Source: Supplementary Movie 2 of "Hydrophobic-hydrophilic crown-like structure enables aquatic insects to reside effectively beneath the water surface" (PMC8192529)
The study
The authors examine the body surface of Dixa longistyla larvae, especially five crown-like structures on the ventral side of the hind segments, using light and electron microscopy, wettability measurements and behavioural tests.

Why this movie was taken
It belongs to the electron microscopy of the body surface. A larva (species not named in the caption; presumably D. longistyla) was put into a field-emission scanning electron microscope with no fixation, drying or metal coating (NanoSuit method, in which the electron beam itself forms a surface film). Beam 1.0 kV, vacuum 10^-3 to 10^-6 Pa. Single greyscale panel of secondary-electron signal, no fluorescent markers; the black side bars are only video borders. The methods give a scan speed of 10-15 fps, but the playback speed is not stated. No clock or scale bar is visible in the first and last frames. Which side of the body faces the viewer is not labelled.

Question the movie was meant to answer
What do the body and surface of an untreated larva look like, and what happens to them over time, under the electron beam in high vacuum?

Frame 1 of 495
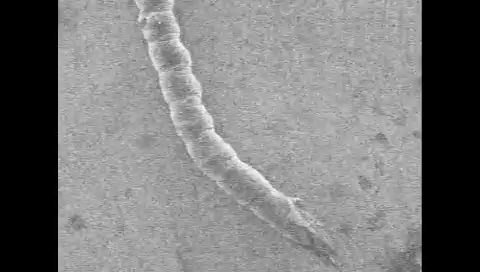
The animal is a dixid larva, a legless-looking tube of segments whose thin, flexible cuticle encloses pressurised haemolymph. In soft-bodied fly larvae generally, body-wall muscles work against that fluid to bend the trunk. Dixids live just under the water surface and breathe air through spiracles near the tail, so the wetting properties of the cuticle matter to how they hold themselves there.

High vacuum should pull water out through the cuticle and collapse this hydrostatic body. The experiment tests whether the beam can turn the larva's own surface layer into a thin film that holds fluids and gases in, as reported for other NanoSuit-treated animals.

At this point the larva still appears well filled: successive segments bulge between distinct constrictions, the trunk follows a smooth curve, and no deep longitudinal folds are evident. The hind body tapers to a narrow terminal process with slender projections at its base, probably tail lobes or bristles. The front end lies beyond the field. Fine surface structure is lost in scan noise, so the crowns cannot be identified, nor can the film itself. One frame cannot show whether the larva is alive; movement or shrinkage in later frames will be the test.

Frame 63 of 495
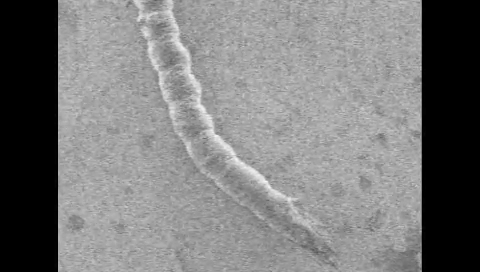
The larva holds both its volume and its posture through this interval. The trunk keeps the same curve and width, the segments still bulge between their constrictions, and the tail projections stay in place, so haemolymph probably still fills the cuticle and water loss has not visibly deflated it. The middle of the trunk now looks a little darker against its bright margins, but the outline has not sunk inward, and changing surface charge or detector contrast could explain that as easily as early flattening.

No bend or wave of contraction passes along the segments, and the tail moves by no more than the marks on the support do, so the body-wall muscles show no detectable activity. The larva could be resting, immobilised or already dead. The preserved shape fits a sealing film, but does not prove one: a new scan appears only about every second frame, so at the 10–15 fps scan rate only some 2–3 seconds have passed, perhaps too few for an unprotected larva to shrivel.

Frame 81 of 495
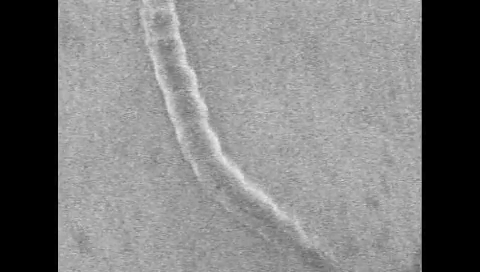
The larva shows no clear muscle response or collapse in this interval. The trunk and tail have shifted, but the marks on the support have moved by about the same amount in the same direction, so this is the field being displaced and not the body wall bending. The larva keeps its curved posture and tapered hind end, and nothing suggests a struggle or a contraction wave.

The intersegmental constrictions now look much shallower, the tail projections have faded, and the margin on the outer side of the curve is broken. The support marks blurred over the same period, which points to defocus or a beam adjustment, so these losses do not show that the cuticle has smoothed or that a film has covered it.

The middle segments may be slightly narrower. That could be early fluid loss lowering internal pressure and letting the thin body wall settle, but poor edge definition could produce the same impression. The case for a sealing film is neither strengthened nor weakened.

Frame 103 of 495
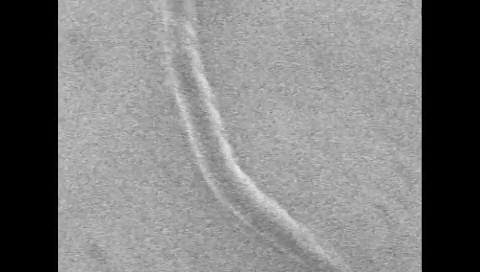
The larva is still holding its shape. When focus briefly returned in this interval, the trunk reappeared with rounded segments, deep constrictions, fine transverse creases at the segment borders, and a bristly tuft at the tail. This corrects the hint of narrowing in the last note: the segments had not settled or smoothed, so that impression came from defocus. The smooth, thin outline now has the same cause, since the support marks blurred again together with the body.

Those bulging segments suggest that haemolymph still fills the cuticle, with no longitudinal folding of the kind a deflating body wall would show. Short projections also stood out along one side of a more anterior segment; they may be bristles or part of a crown, but cannot be identified at this resolution.

As focus was lost, the trunk slid sideways by roughly a quarter of its width while the support marks barely moved. Its middle and tail shifted by similar amounts and the curve did not change, so this is more likely the raised body being displaced in a defocused image than muscle-driven bending. Retained volume is compatible with a sealing film, but slow water loss or too short an exposure remains possible.

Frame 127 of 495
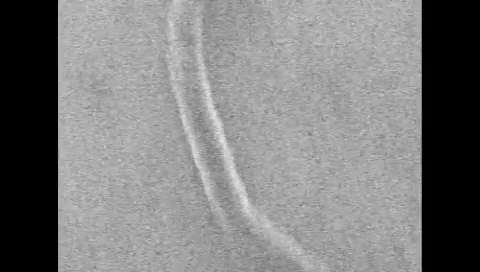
The larva shows no sign of deflating or moving in this interval. While focus was sharp, its segments stayed rounded, with creased constrictions between them, and neither the curve nor the trunk width changed, so haemolymph probably still supports the cuticle. The smoother, seemingly straighter body now is not evidence of muscle relaxation: segment borders, tail projections and support marks blurred together as focus was lost.

The short projections noted earlier belong to a narrow, ring-like region several segments ahead of the tail, most evident on one side. Dixid larvae generally carry small paired prolegs on the front abdominal segments, so these may be prolegs, though bristles or wrinkled cuticle are possible. My "legless-looking" description therefore needs that qualification.

The body-wall muscles produce no visible bending or travelling contraction, so survival remains untested. The repeated return of the same full contours fits effective water retention, but cannot separate a beam-formed film from the cuticle's own barrier.

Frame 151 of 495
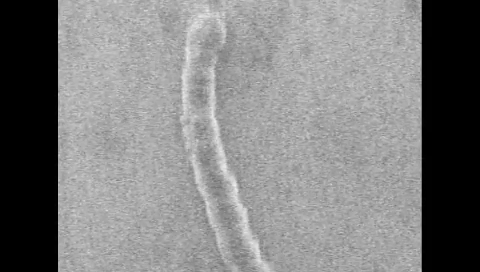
The larva keeps its full, segmented form, and its front end is now in view because the field has moved along the body, not because the animal crawled: the body and support marks shifted together. In the brief sharp phase, the segments bulged between creased borders with no lengthwise folds, so haemolymph probably still fills the front of the trunk too. Their smoother outline now returned with defocus.

A rounded end, probably the head, precedes about three short segments. The next bears paired lobes, one facing the viewer and one at the margin, with smaller bumps just behind. This strengthens the proleg reading, since dixid larvae generally carry prolegs on the first two abdominal segments. If so, the ventral side is at least partly visible, though the five hind crowns lie farther back.

Neither the head nor the lobes visibly move independently, so survival remains undemonstrated. Preserved volume still cannot separate a beam-formed film from the cuticle's own barrier.

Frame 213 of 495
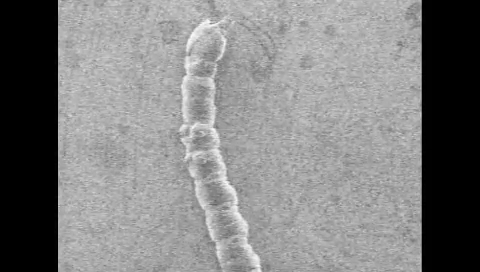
The larva keeps its internal volume and lies still. As focus returned and then held, the front half reappeared with bulging segments, finely creased borders and no lengthwise collapse, all in the same places throughout, so the sharpening is not re-inflation. Haemolymph probably still fills the trunk.

The rounded end can now be read more firmly as the head: a smooth, domed capsule with fine projections at its tip, probably antennae or mouth brushes, narrows into a short, neck-like region before the thorax. Behind the thorax, two successive segments carry lobes or bumps, as expected for the paired prolegs on abdominal segments 1 and 2 of dixids.

Neither head, mouthparts nor prolegs visibly move through this steadier view, which makes immobility more convincing but not death. A curved stain beside the head stays unchanged; it may be fluid left by earlier head movement. Fine creases have not visibly smoothed over, but any nanometre-thin film would be invisible at this magnification.

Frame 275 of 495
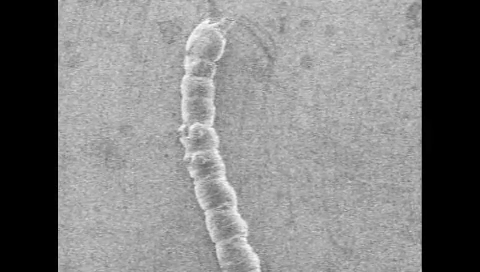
The larva again shows no collapse and no muscle action. The segments behind the prolegs keep their bulging margins and width, so haemolymph probably still fills them. Their centres look slightly darker, but with the outline unchanged this is more likely surface charge or signal contrast than sagging cuticle. A crease across the thorax is clearer now, but it comes and goes with image noise at a fixed place, so it is probably a boundary between thoracic segments and not a contraction.

The head projections and proleg lobes hold their positions. The lobe facing the viewer has a blunt, ringed tip, which fits a proleg end, where dixids generally carry hooks, though none are resolved.

With a new scan about every second frame, the larva has now kept its shape for some 9–13 seconds at the scan rate, plus the unseen pump-down. That is compatible with slow water loss, but without an unprotected larva for comparison it cannot be credited to a film.

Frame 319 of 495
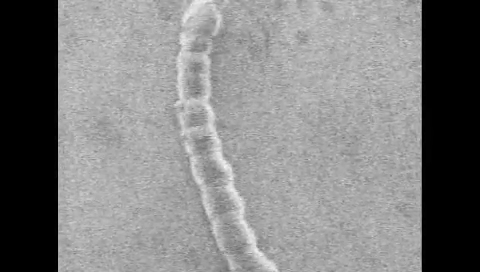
The larva neither deflates nor moves. Through the sharper part of this interval, the head, prolegs and segment borders keep their places and the thorax holds its width, so haemolymph probably still supports the cuticle. The body then slides headward in the field, but the support marks move with it by about the same amount. The viewer is therefore travelling tailward along a still animal, with no crawling or bending by its muscles.

The loss of the proleg lobes and thoracic crease is not the cuticle smoothing or the prolegs retracting, because the support marks blur at the same time. The segments now have darker centres between broad bright margins, which might suggest a lengthwise sag as fluid is lost. However, this contrast strengthens as focus goes and the outline does not narrow, so defocus, perhaps with changing surface charge, is the likelier cause. A sharp view of the same segments would test this. Survival and the sealing film remain unproven.

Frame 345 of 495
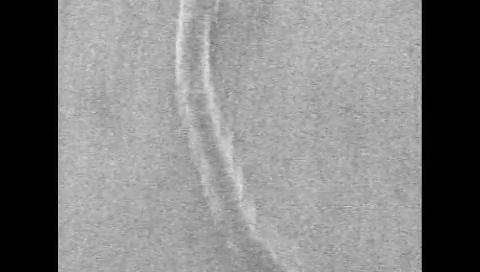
The sharp view called for in the last note shows a larva that is still full. As focus returned, the same segments behind the prolegs bulged between narrow, creased borders at unchanged width, with the thoracic boundary and paired lobes back in their places. Their darker centres remained, but as separate patches interrupted at every segment border, not as one lengthwise trough. That fits rounded cuticle, whose steep margins generally emit more secondary electrons, and weakens the sagging interpretation. Haemolymph probably still holds the body wall out.

The segments bulge more along the inner side of the bend, where a curved trunk would be expected to bunch its flexible cuticle. This asymmetry does not travel or change, so it suggests a held posture, not active contraction.

The smooth, double-edged tube now is defocus: prolegs, borders and support marks fade together, so it does not show cuticle collapse or film spreading. Survival remains untested.

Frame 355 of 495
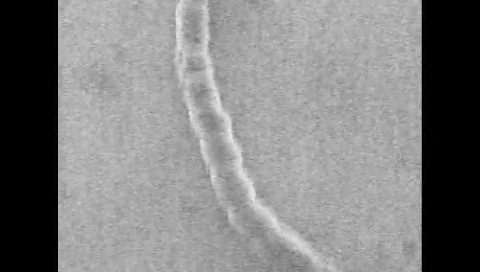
The larva is still full and still. As focus returned, the segments behind the prolegs regained the same rounded bulges and interrupted dark centres, at unchanged width, so the defocused tube had again hidden intact cuticle. The trunk slid headward while the support marks moved by a similar amount; this brings more of the curved hind trunk into view without any bending by the body-wall muscles.

The bulges remain more pronounced on the inner side of the bend and do not travel between segments, which supports a fixed posture. Farther tailward, the outer margin fades while the inner one stays bright. That could suggest the outer wall sinking, but this margin became clearer as focus improved, and a similar gap appeared early in the movie. Uneven electron collection or the body's tilt is likelier.

Haemolymph probably still supports the trunk. The crowns are not identifiable, and neither survival nor the film is tested by this short interval.

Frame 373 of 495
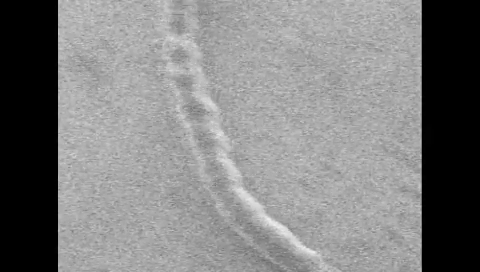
The larva keeps its body wall held out, and its hind trunk now passes a test left open in the last note. As focus sharpened, the outer margin that had seemed to fade toward the tail reappeared as a thin, continuous line, so the gap was not the wall sinking away. A broad bright inner flank and a darker outer one remain there; the trunk's tilt or twist, or uneven electron collection, probably explains this, although slight local flattening cannot be excluded.

Farther forward, the segments again bulged between finely creased borders, most strongly inside the bend, and small lobes, probably prolegs, stood on the outer margin of two successive segments. Neither lobes nor bulges showed a travelling contraction, so the body-wall muscles appear inactive.

The present ragged, faint outline came with renewed defocus of the support as well, so it shows neither shrivelling nor a surface change. Haemolymph retention remains likely; survival and the film remain untested.

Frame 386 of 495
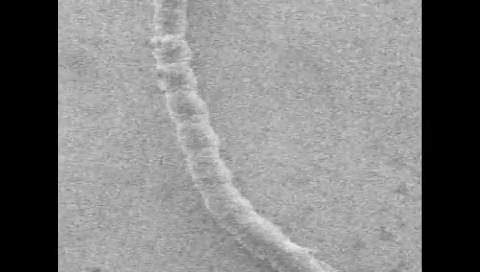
The larva's hind trunk is still full. When focus sharpened, its outer flank appeared as a continuous, convex margin with segments bulging between narrow creases, and the broad bright band inside the bend shrank toward a thin rim. This weakens the slight local flattening left open in the last note: the dark outer flank was mostly defocus, and haemolymph probably supports the wall on both sides.

The same view confirms small lobes on the outer margin of two successive segments, probably the prolegs, and shows a fine, pointed projection from the inner margin near the tail. This may be a bristle or small process; the crowns remain unidentified.

The front and hind trunk shifted together, by slightly more than the support marks, as focus returned, then stayed put through the sharp view. With the curve unchanged and no travelling contraction, beam adjustment is likelier than muscle bending. The softer segment borders now again come with renewed defocus. Survival and the sealing film remain untested.

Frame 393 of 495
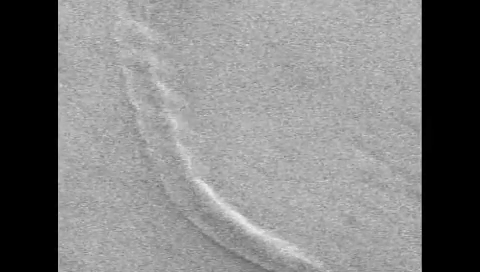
The larva probably does not lean here; the whole field slides. By the end of the interval the front trunk, hind trunk and support marks have all been displaced by about one body width in nearly the same direction, so the apparent outward lean of the front trunk needs no contraction of its body-wall muscles. The hind trunk seems to stay in place only because it lies roughly along the direction of the slide. The old segment pattern fades in place while a displaced, smooth outline emerges, as would happen if the display averages successive scans. No segment shortens and no wave travels, but whether the tail tip turns cannot be judged in this blur.

The sharp ridge along the inside of the hind trunk is not good evidence of a new fold in sinking cuticle. The support marks have become streaks running in roughly the same direction, so directional blur probably keeps that edge crisp while erasing the transverse segment borders. The outer margin remains opposite it, with no clear narrowing, so haemolymph probably still fills the trunk.

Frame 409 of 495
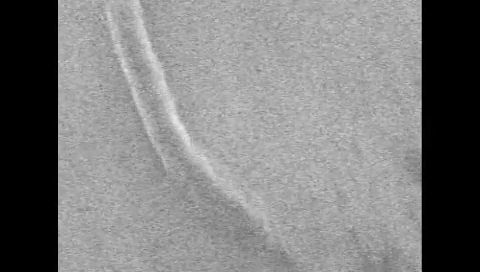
The larva probably straightens its tail here, the first sign that its body-wall muscles still work. As focus returns, the tail end beyond the small pointed projection is turned toward the inside of the bend. It then swings outward into line with the trunk, while the projection and the nearby support marks stay almost still. Relaxation of muscles on the inner side, with haemolymph pressure and elastic cuticle restoring the shape, could do this. The swing spans about three scans, some 0.2–0.3 seconds at scan rate. Its start is unseen, and focus is still improving, so image distortion is not excluded.

The sharp inner ridge in the last note was not a fold: it broke up into rounded segments with the same interrupted dark centres at unchanged width, so haemolymph probably still fills the trunk. The front trunk settles along with the support marks and shows no bend of its own.

The straight double outline now, with its outer hind margin lost, came with renewed defocus as the field slid headward. The diffuse darkness there has no sharp wet edge, so it is probably uneven signal, not leaked haemolymph. The film remains untested.

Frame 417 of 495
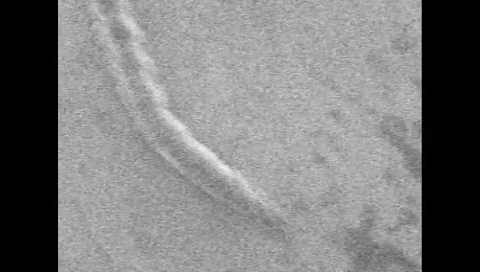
The larva shows no sign of emptying and no further bend that can be made out. Its whole visible trunk slid headward in the field, and the support marks beyond the tail moved by about the same amount in the same direction. Most of the apparent increase in bend therefore comes from a different stretch of the body being shown, although focus is too poor to exclude a small bend.

The hind trunk's outer margin, lost in the last note, reappeared as a thin line opposite the bright inner flank, so the cuticle had not caved in there. The diffuse darkness beside it weakened over the same frames, which further argues against leaked haemolymph.

Farther forward, inner bulges and a dark segment centre began to return. The step in the inner margin behind them emerged with this partial refocusing and is probably a segment border, not a new buckle. Haemolymph probably still supports the trunk. Survival still rests on the earlier straightening of the tail; the film remains untested.

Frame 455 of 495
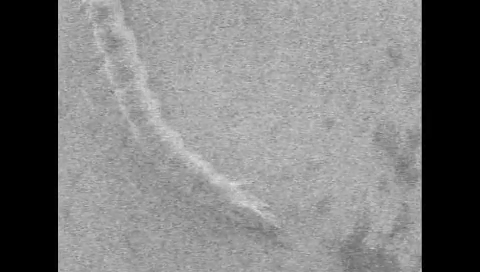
The larva bends its hind trunk here, a second and clearer sign that its body-wall muscles still work. Starting from a sharp view, the tail end swings toward the inside of the curve by roughly half a trunk width while the outer flank ahead of it bows slightly outward. The larva is still partly bent as focus softens, then returns close to its earlier posture. The support marks beside the tail stay put and sharp during the swing, so a field shift or defocus does not explain it.

Muscles contracting along the inner side against pressurised haemolymph would produce such a bend, and fluid pressure with elastic cuticle could straighten it. With a new scan about every second frame, the excursion lasts roughly 0.5–0.7 seconds at scan rate. Local charging that displaces the tail or distorts its image remains possible.

The segments were full again after the bend, so the fluid is retained; the faint body now is defocus. Survival looks likelier, but the film is still unproven.

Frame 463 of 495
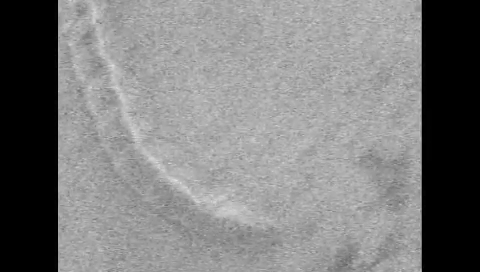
The larva is probably curling its tail end inward again, though blur makes this weaker evidence of muscle action than the previous bend. The hind trunk appears to move outward by most of a body width, yet the support marks beyond the tail move by a similar amount in the same direction and blur, so that displacement is the field shifting. What remains is a tail turned toward the inside of the curve, which the field shift does not explain.

Contraction along the inner body wall against haemolymph could produce that posture, and it matches the side of the earlier bends. The old inner flank fades while a smooth, displaced edge emerges, but the support marks fade and reappear in the same way, as expected if successive scans are averaged while the field slides. This explains the double outline, not the tighter curve. Image distortion remains possible until the view sharpens.

The loss of bulges along this edge is probably defocus, not cuticle stretched smooth. Farther forward, the faint outer margin still runs opposite it at about the former width, so the trunk has not emptied. Survival still rests mainly on the earlier bends; the film remains unproven.

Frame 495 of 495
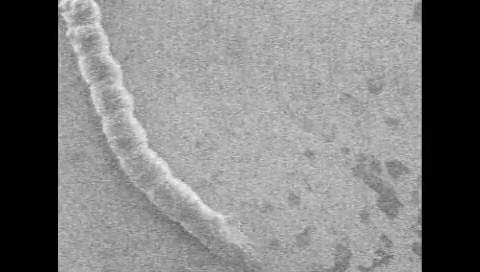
The larva is flexing its hind trunk repeatedly, the strongest evidence so far that its neuromuscular system still works in vacuum. The tail is turned inward as focus returns, straightens, swings inward again by roughly half a trunk width, then straightens by the end. The support marks stay sharp and almost fixed throughout. The tail end blurs during each inward swing while those marks stay crisp, so it may also be moving fast or lifting off the support. Contraction along the inner body wall probably drives each swing, with pressurised haemolymph and elastic cuticle helping restore the shape. With a new scan about every second frame, one full cycle lasts roughly 0.7–1 second at scan rate.

The inward posture suspected in the last note persists once the view is sharp, so it was a real bend. Local charging now looks unlikely, though not excluded.

The segments end full and unfolded, so fluid is retained throughout roughly 16–24 seconds at that rate. This fits a protective NanoSuit film, but the movie neither resolves one nor includes an unprotected control. The hind crowns remain unidentified.

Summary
A dixid larva is a fluid-filled tube: haemolymph under pressure holds out a thin, creased cuticle, and body-wall muscles bend the trunk by working against that fluid. High vacuum threatens this system by drawing out water. The image refreshes only about every second frame, so times assume one scan per 2.1 frames at 10–15 scans per second; true playback speed is not stated.

The larva was already full at frame 1. Its segments bulged between constrictions, and this shape returned at each sharp view (for example frames 112, 213, 325 and 382). The same segments had nearly the same width at frames 112 and 382. Smooth, double-edged or incomplete outlines, as in frames 345 and 409, came with defocus. The view moved to the head and probable prolegs by about frame 151 (5–7 s), then back toward the tail by about frames 355–386.

The head, prolegs and front trunk showed no clear contraction. The tail was still through the first 60 or so frames. In the last 100 frames it moved repeatedly: it straightened from an inward turn at about 395–400, swung inward and back at 424–439, was turned inward again by about 463 and straight by 474, then swung inward and back at 480–495. Nearby support marks stayed nearly fixed through each swing seen in a sharp view. Its muscles therefore probably still worked.

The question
The movie answers partly. The untreated larva shows plump segments, finely creased borders, a domed head, probable prolegs, and a tapered tail with projections (sharp views around frames 1, 213 and 382). Over about 16–24 s it shows no clear shrinkage, lengthwise folding or leakage. The tail swings make survival likely, in line with the movie's caption, which calls the larva living.

The movie does not show why the larva resists drying. No film is resolved, there is no unprotected control, and pump-down is unseen. In Drosophila, larvae kept in vacuum for 60 minutes without irradiation were poorly preserved while irradiated ones kept their shape (PMC7471950), so a recording this short is a weak test of protection. Small water losses would escape notice, and the hind crowns and their fine surface cannot be identified.

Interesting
1. The tail swings repeatedly toward the same side, each swing lasting roughly 0.5–1 s at scan rate. This could be an escape, oxygen-shortage or beam-evoked response. Confidence that it is real bending: high; cause: low. The tail was still early but out of view mid-movie, so the onset is uncertain. Track curvature with the tail always in view, vary beam dose, and compare killed larvae and larvae in low oxygen.

2. The segments return to full shape after each bend. Any protective layer must therefore tolerate flexing, or the cuticle itself retains water well. Confidence in retained shape: high; in either mechanism: low. Compare mass loss with and without beam exposure, and section the creases by transmission electron microscopy.

3. Dark stains lie on the support near the head and tail. In Drosophila larvae, dark marks on the stub were surface substance rubbed off as the animals moved, the same kind of material thought to form the film (PMC7471950). These could be the same, or water or unrelated contamination. Confidence: low to moderate. Image the clean support before loading, film the larva through pump-down, and analyse the residue chemically.

